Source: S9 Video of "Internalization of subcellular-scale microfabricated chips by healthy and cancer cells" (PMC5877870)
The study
The authors make micron-scale silicon-based test chips ("tags": two aluminium spiral coil layers encased in silicon oxide, about 1.5 µm thick, four lateral sizes) as non-functional models of wireless sensors. They add them, without lipofection or special surface functionalization, to cultured cancer cells and normal fibroblasts and film how cells and tags behave.

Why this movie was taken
It is the colon cancer example with a 9 µm × 15 µm tag. Human colorectal cancer cells (HCT116) are in a glass-bottomed chamber at 37 °C and 5% CO2, with about one tag per five cells. Single-panel bright-field time-lapse on a Nikon spinning/scanning disk confocal microscope; grey only, with no fluorescent marker. The tag is not labelled in the frames. The printed clock runs from 0 to about 11 h 16 min over 339 frames, so about 2 min per frame if evenly spaced. Printed scale bar 5 µm.

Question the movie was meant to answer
How do colon cancer cells and a tag of this size interact, if at all, over several hours, and where is the tag relative to the cells over time?

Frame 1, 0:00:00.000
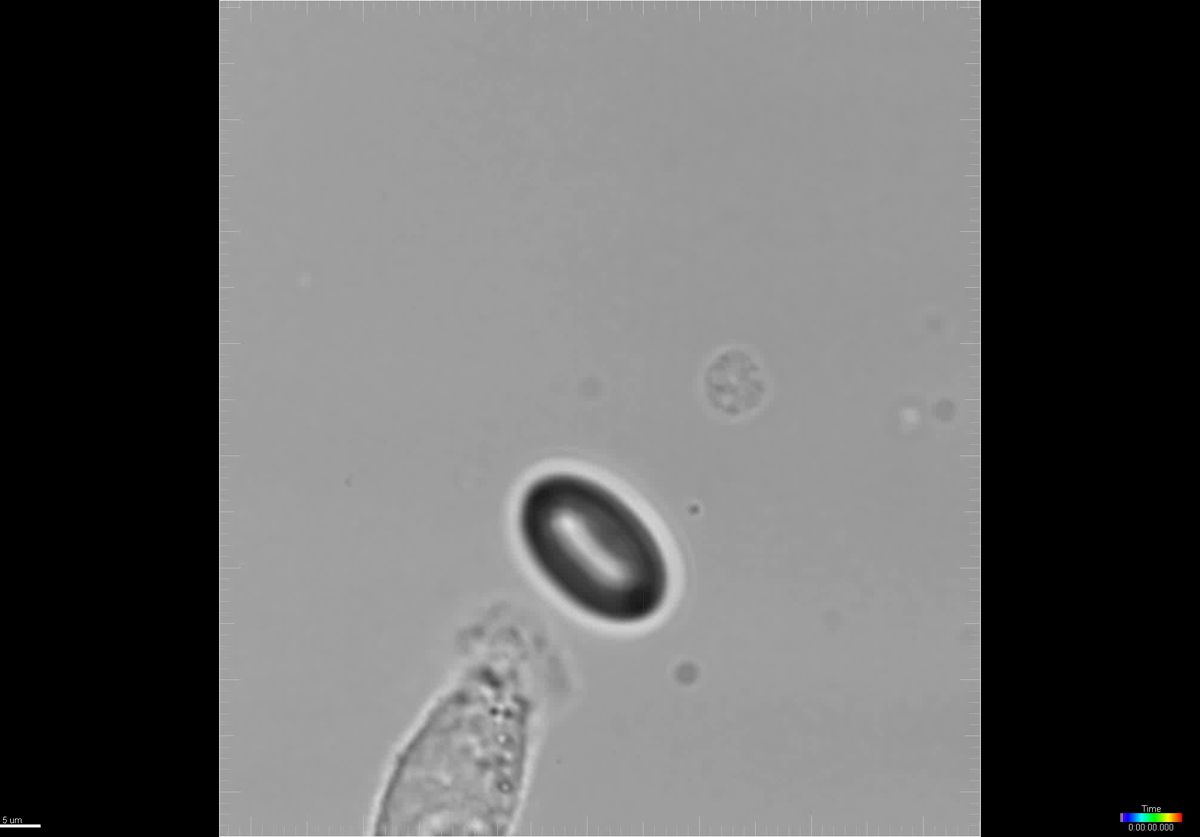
An HCT116 cell, an epithelial colon cancer cell, is attached to the glass close to what is most likely the tag, and the two do not clearly touch yet. Cells of this kind crawl by pushing out actin-driven lamellipodia and ruffles, gripping the substrate through integrins and pulling the rear forward. Their membrane also samples whatever it meets. The tag is inert silicon oxide around aluminium, so it cannot move itself; in serum-containing medium such surfaces usually pick up adsorbed proteins that cells can grip. The movie asks whether a cell ignores, pushes, carries or engulfs an object nearly as large as itself, without lipofection to help.

At the start, the cell's tapered body enters the field with dark granules and vesicles packed along one side. Its narrow end carries a thin, irregular, softly focused fringe, probably a ruffling protrusion, which lies only a few micrometres from the tag. The tag is the smooth, strongly refracting oval; it measures about 15 × 9 µm, the nominal size, so it is probably lying flat with its broad face in view. The small granular sphere farther away is probably a cell fragment or apoptotic body. One frame cannot show whether the cell is advancing toward the tag.

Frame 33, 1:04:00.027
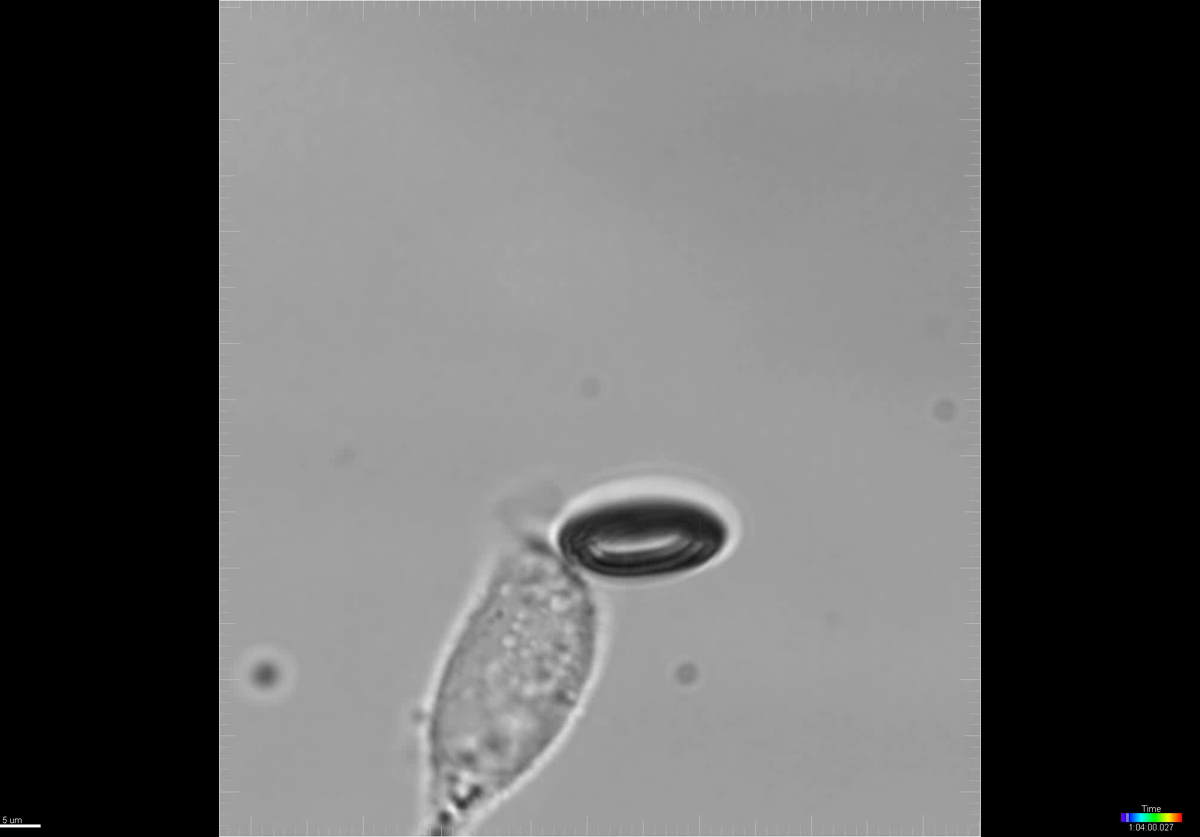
The HCT116 cell has crawled up to the tag and is now moving it. Its front advanced roughly 12 µm in 64 min, and its narrowing rear has come into view, so the whole body translocated rather than just extending a process.

The tag stayed still while the cell closed the gap. It first tilted at 0:24, when the ruffling fringe reached its near side. It settled back almost flat by 0:46, tilted again, stood nearly on edge at 1:00 and dropped partly back at 1:02. Within the last 2 min it swung by about 45° in the plane, so that one end now sits against the cell's leading edge. Its narrower outline means it is seen more obliquely. Tilting back and forth fits a protrusion that repeatedly pushes, grips and slips, probably through actin-driven ruffles and integrins binding adsorbed protein. Passive drift is less likely, because the tag did not move before the cell arrived.

The tag remains outside the cell: contact is at one end, with no membrane visibly wrapping it. Whether it is adhering or merely being pushed is still unclear.

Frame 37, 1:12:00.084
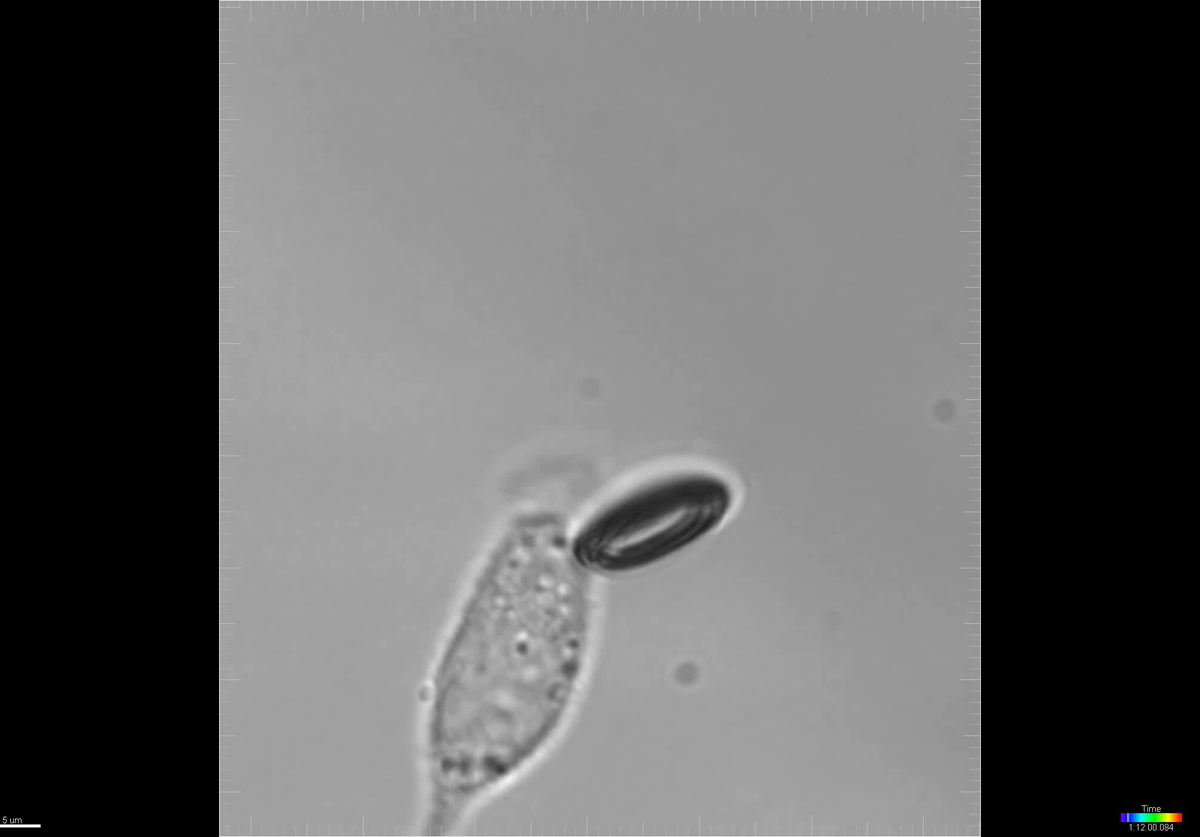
The HCT116 cell keeps hold of one end of the tag while its front pushes on past it. The body moved forward about 2 µm in 8 min, and a faint, broad ruffle now fans out ahead of the cell and beside the tag. The contact therefore lies a few micrometres back, on the shoulder of the leading end.

The tag swings a further 20° or so around this contact: its far end sweeps about 4 µm, while the held end moves only about 2 µm. The rotation is uneven, slipping back by about 5° between 1:08 and 1:10, and the apparent width narrows and then partly recovers, so the tag is also rocking out of plane. Pivoting at the cell's edge favours adhesion over simple pushing, probably integrins gripping adsorbed protein while actin flow and body movement turn the tag. Pushing by the cell's flank could still contribute.

No membrane visibly advances along the tag, so engulfment has not visibly begun.

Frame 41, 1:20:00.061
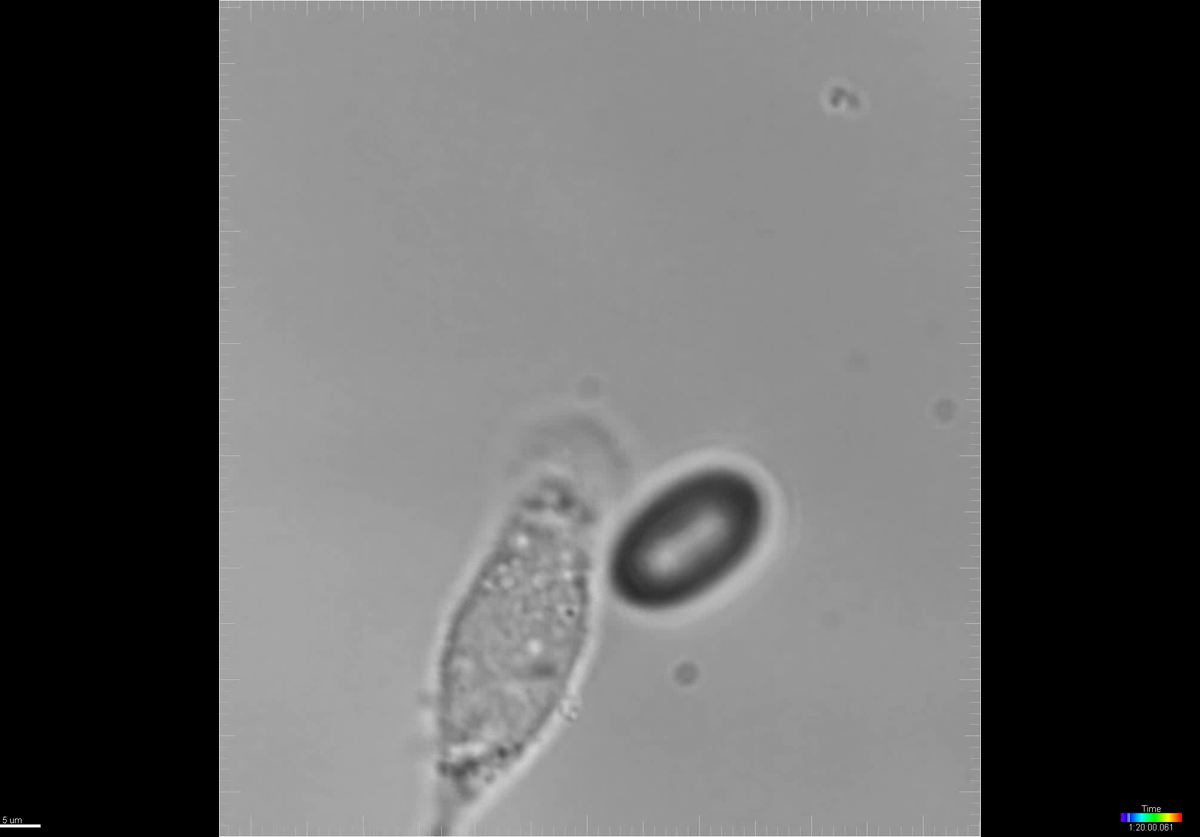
The HCT116 cell loses its hold on the tag, which drops back toward lying flat. Up to 1:14 the cell keeps the tag steeply tilted, its near end slightly overlapping the cell's shoulder. By 1:16 the tag shows its broad face again, has swung about 20° and has moved about 4 µm, leaving a gap of about 3 µm at its near end. A flip within 2 min fits a few adhesions slipping or detaching under load, after which gravity settles the tag; a sudden shove from a ruffle could also tip it over.

By 1:18 the tag has turned back by roughly 10° and its near end lies closer to the cell, then it stays almost still. A thin tether or lamella too faint to see may still link them. Meanwhile the cell advances about 3 µm, and its ruffle fans out ahead and beside the tag.

The grip inferred earlier was therefore weak or transient, and the tag remains outside the cell.

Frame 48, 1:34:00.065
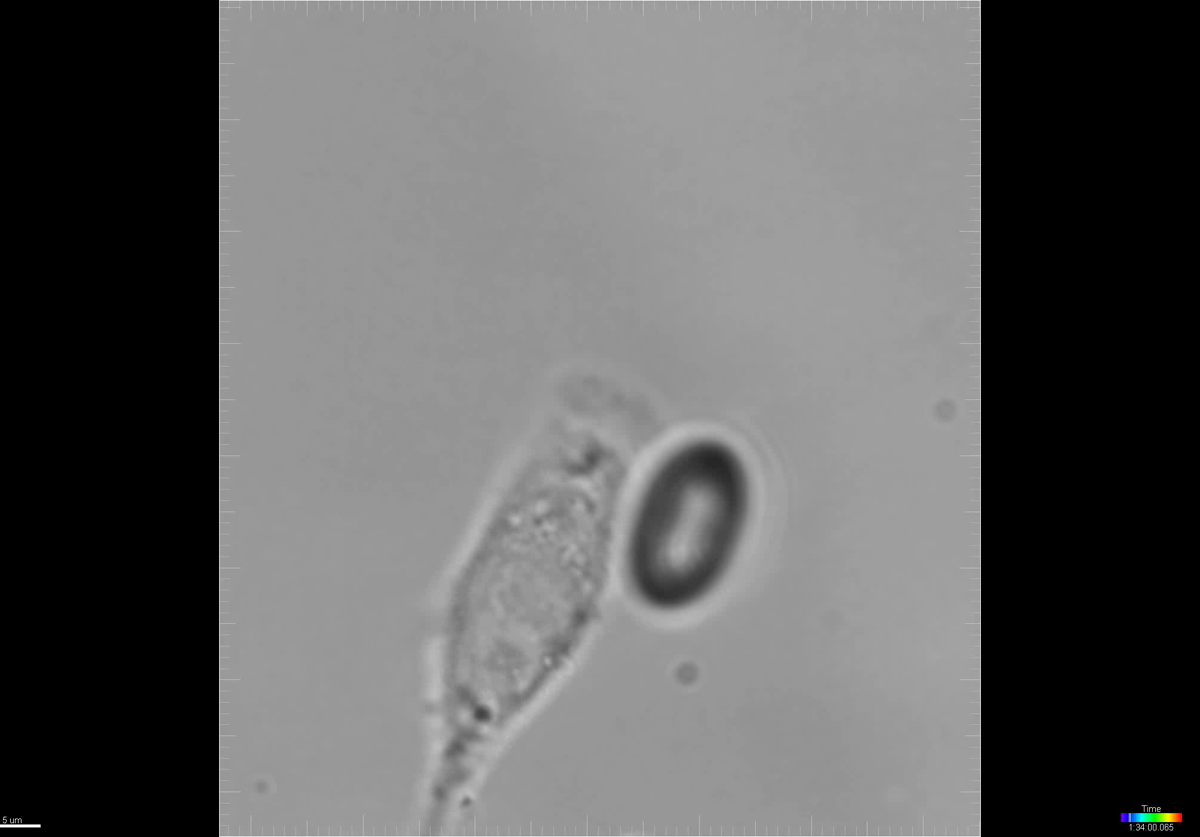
The HCT116 cell engages the tag again, this time along its flank. From 1:20 to 1:30 the tag hardly moves while the cell creeps forward beside it, so the earlier release had left it largely uncoupled. Then, within about 4 min, the tag swings roughly 30° until it lies nearly parallel to the cell.

The turn has two steps. By 1:32 the tag's near end has moved back and outward, as expected if the advancing, broadening shoulder pushes it. By 1:34 the whole tag has shifted about 2 µm in the direction of travel, and its leading end lies beside the ruffle. Pushing alone explains that forward shift less well; new adhesions or a grip by the ruffle probably contribute, though no link is visible.

Over the 14 min the front gains about 4 µm and the tapering rear follows, so the tag does not stop migration. It still lies beside the cell, with no visible engulfment.

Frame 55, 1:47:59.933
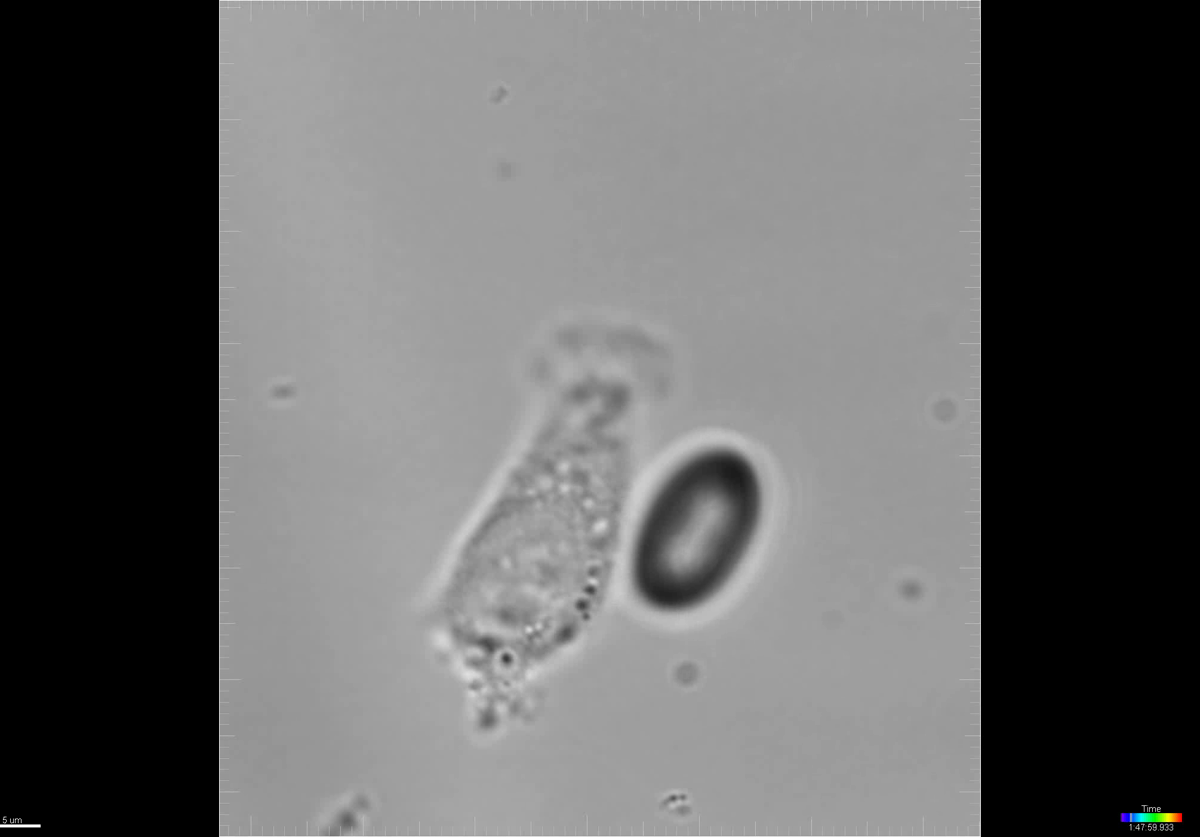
The HCT116 cell releases its rear and snaps its tail forward. While the front moved ahead, the tail stayed stretched beyond the field until at least 1:44. By 1:46 its knobbly end has entered view, and by 1:48 it has recoiled a further 7 µm or so into a short, lumpy stub. Such abrupt shortening fits rear adhesions failing under tension, with elastic recoil and probably actomyosin contraction pulling the tail in. The lumps are probably slack membrane and cytoplasm gathered as it shortens. Dark vesicles become distinct along the rear flank just before and during recoil, perhaps because this region thickens or shifts in focus.

The front gains about 5 µm, and its ruffle spreads into a broad arc. The tag's centre stays within about 1 µm, but the tag rocks: it turns roughly 10° early, swings slowly back, and turns about 7° again in the same 2 min as the tail recoil. A light contact could pass on that jolt, though the timing may be chance. The tag lies beside the flank without being carried forward, which weakens the earlier suggestion of a new grip and favours brief pushing or weak contact. No engulfment is visible.

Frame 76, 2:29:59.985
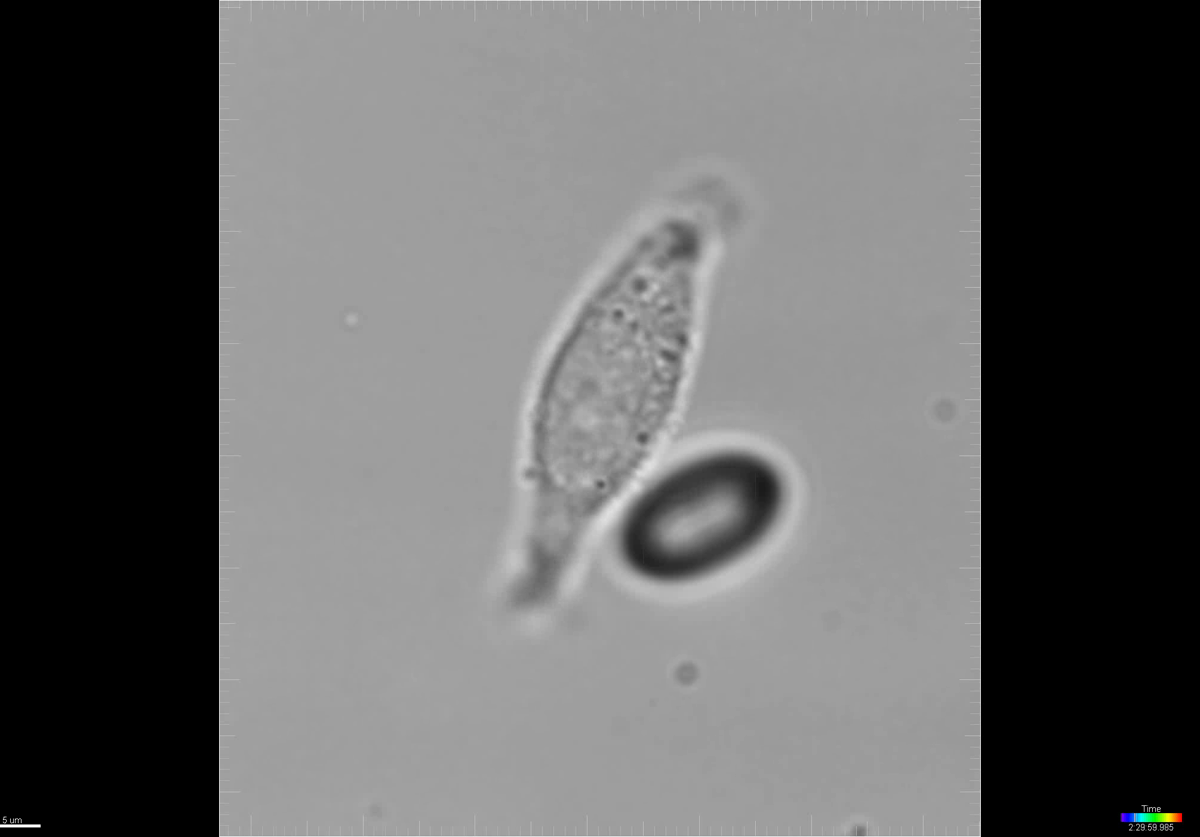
The HCT116 cell passes the tag and leaves its centre nearly in place, covering about 15 µm in 42 min while the tag's centre shifts only about 1 µm. Until about 2:08 the rear gains more ground than the front, so the cell shortens, probably as actomyosin contraction and adhesion release finish drawing in the tail. The front then speeds up and the body elongates into a spindle. The rear is not passive: small ruffles appear there, and from about 2:12 it pushes out a new narrow process with a faint fringe that reaches some 4–5 µm back toward where the cell came from, before it too is drawn forward. The cell thus keeps a second, weaker protrusive pole. The ruffle at the front narrows, suggesting more focused protrusion.

The tag stays still at first, turns about 10° between 2:04 and 2:14, rests, then swings about 20° in the last 2 min. Its near end moves about 3 µm forward along the tapering flank while its far end swings outward. Outward pressure from the passing body may explain the first turn; the later one, where the flank narrows, fits traction by weak adhesions better. So far the contact has turned the tag without carrying it, and no engulfment is visible.

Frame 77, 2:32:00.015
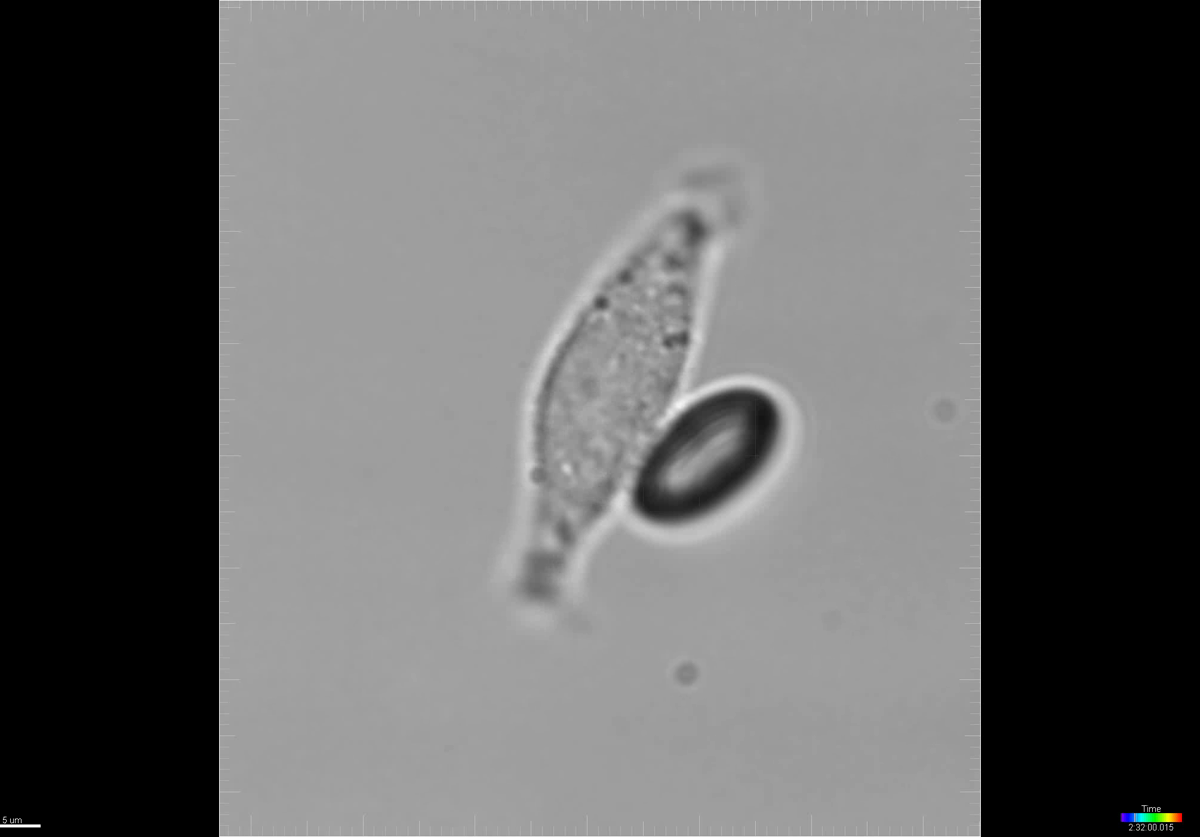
The HCT116 cell now pulls the tag forward and snug against its flank. In about 2 min the tag's centre jumps roughly 5–6 µm in the direction of travel and its long axis turns about 12° toward the cell's, while the cell's own front gains only about 1 µm. A flank moving this slowly cannot have pushed the tag that far. Medium flow is unlikely too, because floating debris has drifted through for hours while the tag's centre kept its place within about 1 µm for the preceding 40 min.

Traction fits better. The flank now bulges slightly toward the tag and meets it along part of one side, and the tag begins to tip, probably because adhesions or a thin process too faint to see contracted or recoiled and hauled it in. Retrograde actin flow usually carries surface-bound objects rearward, so it does not readily explain this forward jump.

A contact that had only turned the tag now moves it bodily. The tag still appears to be outside the cell, with no visible membrane wrapping around it.

